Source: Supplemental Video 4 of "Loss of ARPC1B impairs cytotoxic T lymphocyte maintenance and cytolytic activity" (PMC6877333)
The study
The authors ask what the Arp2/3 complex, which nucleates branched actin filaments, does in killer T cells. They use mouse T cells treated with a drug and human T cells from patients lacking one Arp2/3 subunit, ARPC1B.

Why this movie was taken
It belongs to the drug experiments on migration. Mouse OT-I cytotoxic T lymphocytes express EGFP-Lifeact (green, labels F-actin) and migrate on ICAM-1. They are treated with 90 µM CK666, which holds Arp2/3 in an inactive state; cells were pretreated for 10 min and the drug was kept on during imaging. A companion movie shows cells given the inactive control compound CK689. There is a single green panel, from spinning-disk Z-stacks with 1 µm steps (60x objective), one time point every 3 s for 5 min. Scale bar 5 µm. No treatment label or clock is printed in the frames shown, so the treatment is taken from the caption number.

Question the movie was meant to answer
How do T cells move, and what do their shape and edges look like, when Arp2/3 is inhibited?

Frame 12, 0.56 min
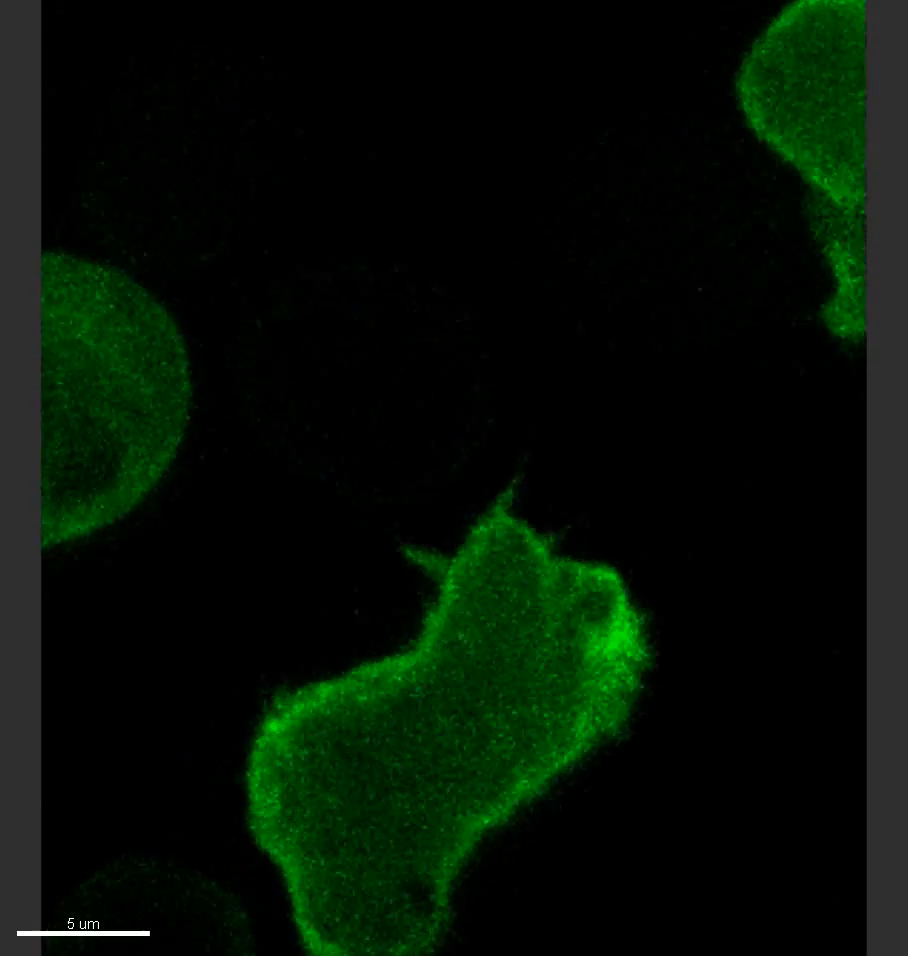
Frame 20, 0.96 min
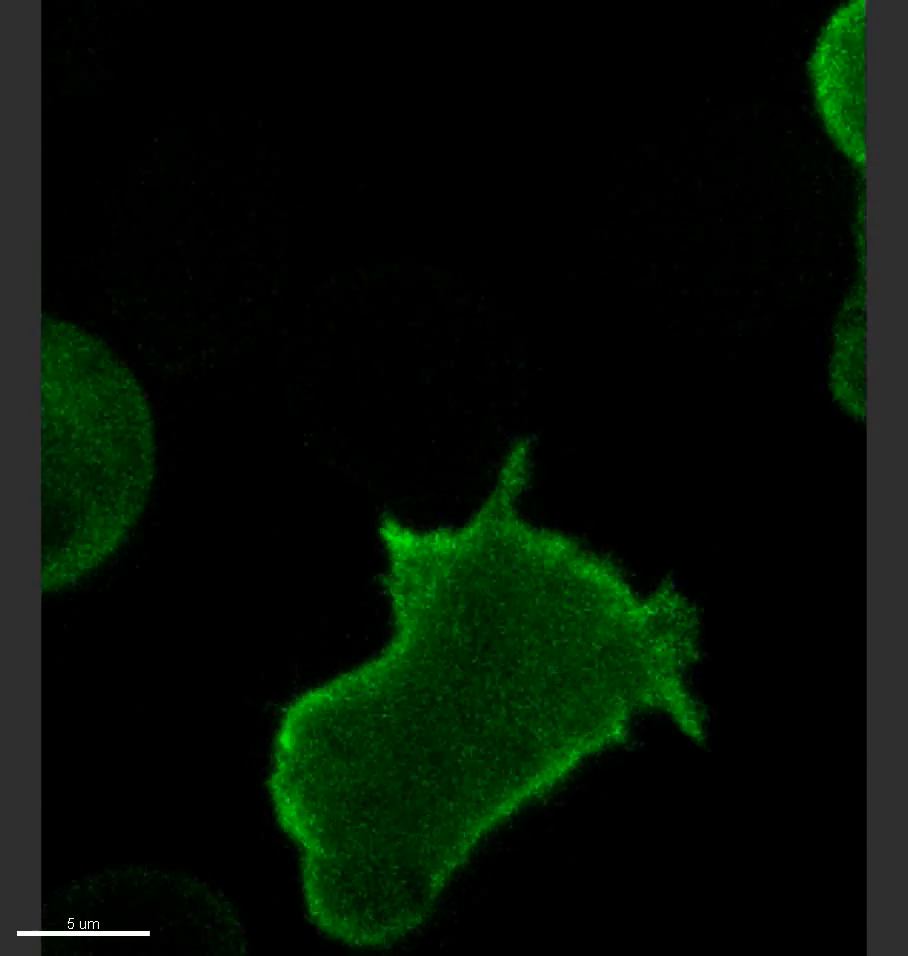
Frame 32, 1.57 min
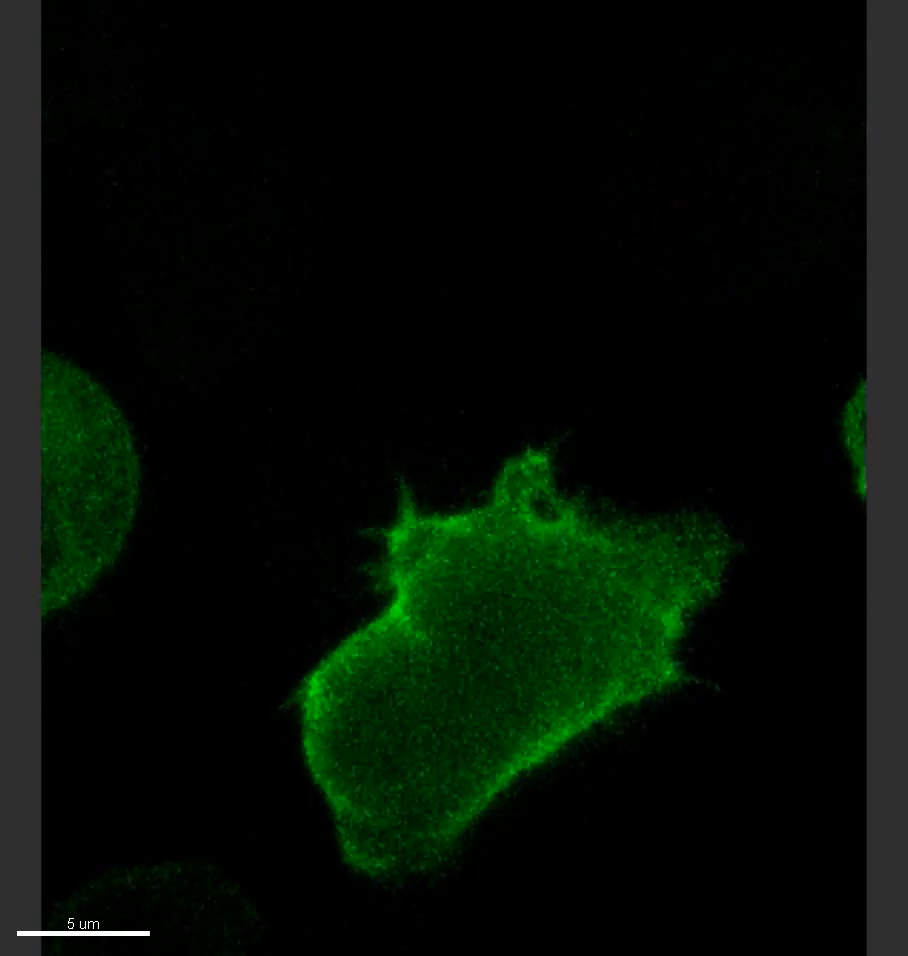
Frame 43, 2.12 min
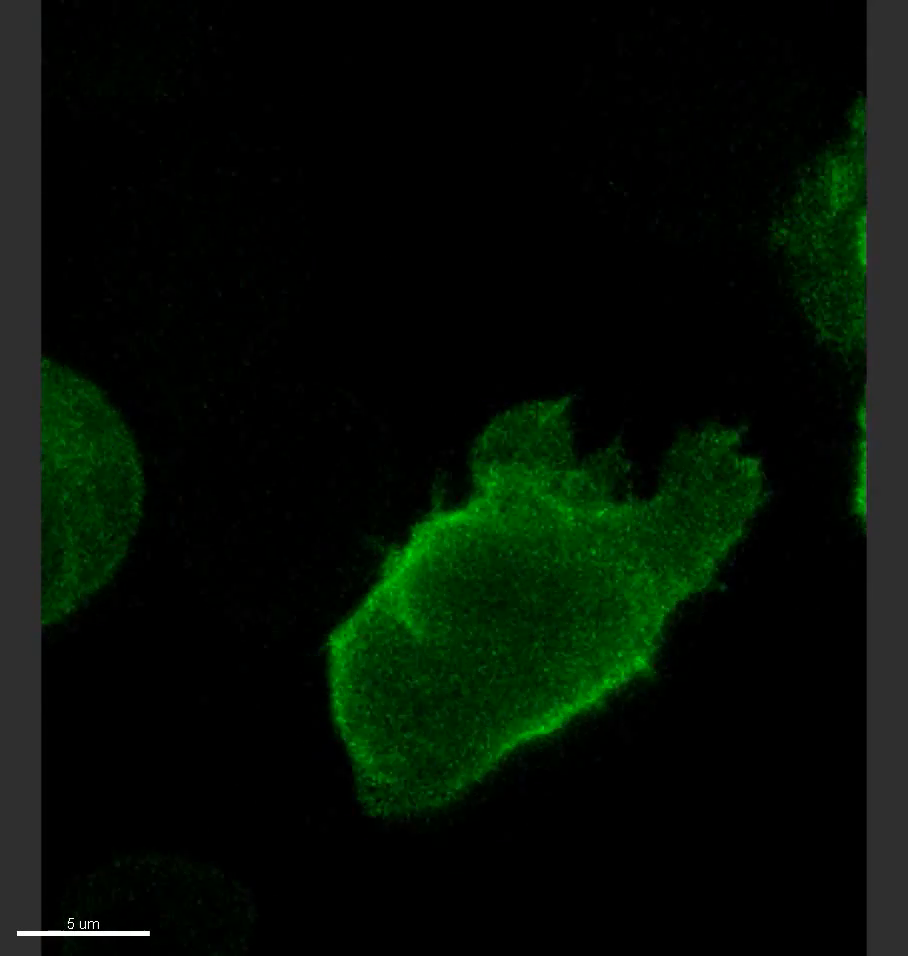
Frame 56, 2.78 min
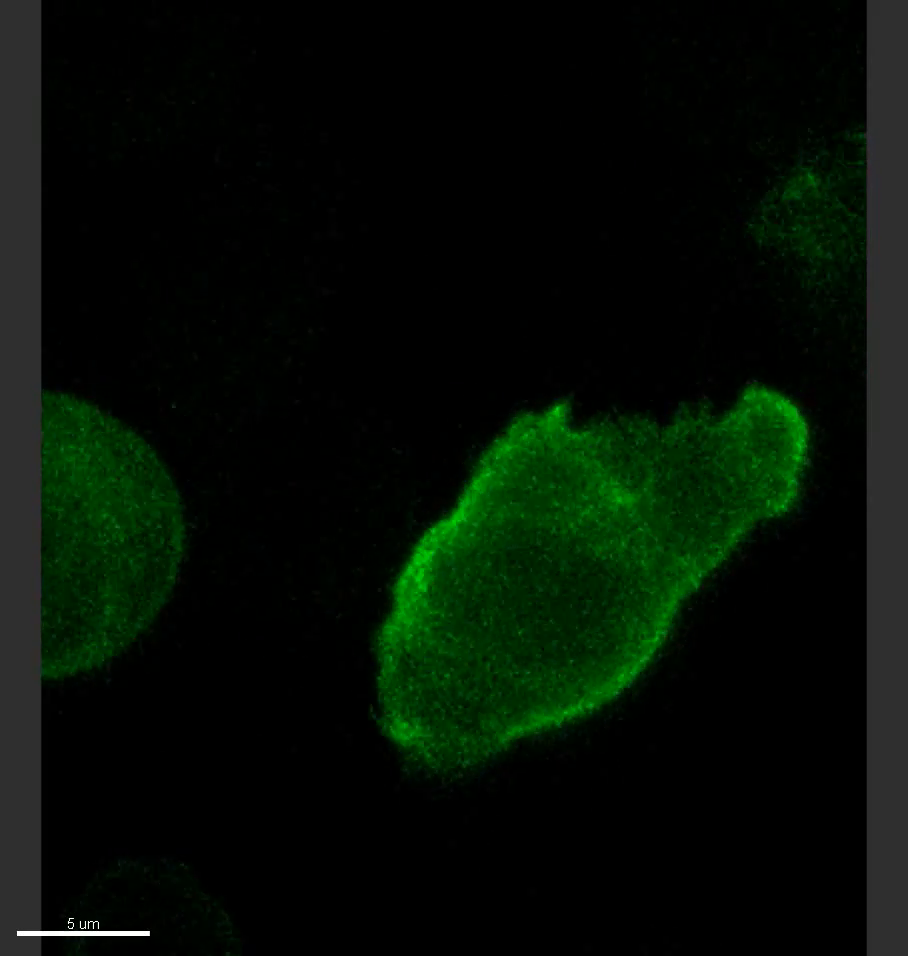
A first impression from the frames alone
Smooth bulges are kept as new front while the old cortex behind them dissolves, giving a bleb-and-keep ratchet. Seen: at least five times (about 0.35-0.56, 2.07-2.27, 2.58-2.78, 3.64-3.84, 3.99-4.34 min) a dim, smooth bulge passes a Lifeact-rich edge and gains its own rim. The inner arc then fades, usually within 6-20 s, and none of these bulges visibly retracts. Known: classical blebs rebuild cortex and are then usually pulled back by myosin. Inference: on ICAM-1, adhesion or rapid loss of the old cortex may turn each bleb into net advance, a step-wise way to move without a stable lamellipodium. The companion control also shows one dim protrusion with a late rim, so drug specificity is open.

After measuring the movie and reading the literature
Killer-T-cell blebs: some kept, some withdrawn
In one killer T cell with its actin-branching machine inhibited, five balloon-like bulges burst past the old edge within seconds and grew a new actin rim; three of the five were largely kept for 30 seconds, one shrank by about a third and one was pulled back, so they do not form a strict one-way ratchet.

A bleb differs from an actin-driven sheet: membrane comes off the cortex, cytosol fills the bulge, new cortex grows beneath the membrane, and the old cortex is left as a scar. The first reader saw this at least five times in one CK666-treated killer T cell and proposed that every bulge is kept, making a ratchet.

The tests that the ratchet needs, membrane, adhesion and myosin imaging, cannot be run on this single-colour movie. The retention test can, and it went against the strict claim: 3 of 5 blebs keep at least 87% of their area at 30 s, one keeps 68% and one 37%. The last, at the flank, returns almost to its starting line by frame 90, with the cortex at its base bright and in place. The reader's window ended at frame 87.

The bulges themselves are real. All five are smooth and dim at first and pass a bright Lifeact edge; three profiled edges jump 1-2 um in 6-9 s, and in four of four profiles the rim rises over 9-12 s. No repeated frames, jumps or saturation change were found. The old cortex fades clearly in two of four profiles, slowly in one and not at all in the withdrawn bleb, but a second, area-based measure did not reproduce the fading in the first two.

The blebs were not the main engine in this cell. Between frames 13 and 40, after the first bleb and before the second, the front gained about 6.3 um by dim sheets and spikes. The third and fourth blebs added 2.6 and 1.3 um, with about 1.1 um lost in between.

Retention is not specific to the drug. Of four other movies opened, one shows kept dim protrusions, and it is the CK689 control: one bleb lasts over 90 s without that cell advancing, and one late-rim protrusion of the main cell is kept.

The source paper already says that these cells 'displayed small membrane blebs', citing this video, and Figure 3D plots only speed. Arp3-knockdown OT-I cells show similar blebs with delayed actin that expand in 19 s and retract in 32 s. The general idea, scar degradation with migratory blebs often not retracted, is in print for Dictyostelium.

What is left is the mixed fate of five blebs in one cell, plus a weak, untested hint that fate follows the scar. A membrane dye with myosin in many cells would test it. I rate this a known process in a slightly new setting.

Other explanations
1. Adhesion to ICAM-1 pins each bleb, making a ratchet (about 15%): E1 and E4 fit; 2 of 5 withdrew on the same surface, and a CK689 cell keeps a bleb over 90 s without advance. The needed test, adhesion or contact imaging, cannot be run here.
2. All five are thin sheets entering the Z-stack (about 8%): dim sheets do occur (f27-41, f81-92) but are ragged and grow over tens of seconds; the bulges are smooth and jump 1-2 um in 6-9 s.
3. Long retention is only the cell body moving over the bleb (about 40% for the 1-3 min value of E1): the centroid moved 12 um in 87 frames. The 30 s values are less affected.
4. CK666 specifically stops retraction (about 10%): kept protrusions also occur with CK689, and withdrawal occurs with CK666.

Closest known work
PMC5532237 (opened, passages), nearest for the idea: a bleb leaves an F-actin scar that is degraded while new cortex forms, and 'when used as a migratory mechanism, blebs are often not retracted, and thus generate sustained forward motion'. Differs: Dictyostelium under agarose.
PMC7028084 (opened, passages), nearest for the cell: Arp3-knockdown OT-I Lifeact-GFP CTLs blebbing at the leading edge; F-actin follows the membrane by about 1 s; diameter about 3 um; expansion 19 s, retraction 32 s; >600 blebs. Differs: knockdown, collagen and zebrafish; described as transient; no kept fraction in the passages read.
PMC12699424 (opened, short record): same scar cycle; partial retraction possible without myosin II; Dictyostelium.
PMC4072770 (opened, passages): Arp2/3 inhibition raises blebbing and weakens cortex-membrane coupling in epithelial cells; pseudopods poorly adherent and inefficient.
PMC5800805 (opened, passages): SCAR mutants supplement pseudopods with blebs; no bleb-fate passage found.
Left as new: only the fate of five blebs in one CK666-treated CTL on ICAM-1.

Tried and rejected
Automatic detection of newly covered patches: found events, but in the control it mostly picked up lamellipodial advance and a touching neighbour, so bleb rates were not compared between drugs. The E1 kymograph line missed the bleb axis; E1 rests on images and area retention. 2D old-cortex band: went against the scar-fate link in E3 and E4, agreed in E1 (ratio 1.78 to 1.27, kept) and E5 (ratio rising, withdrawn); cell motion carries other edges into the band, so it decides nothing. The second-cell mask is unreliable as the cell leaves the field. Front values after about f88 unused (contact with a second cell). Kept fractions for control blebs were not measured.

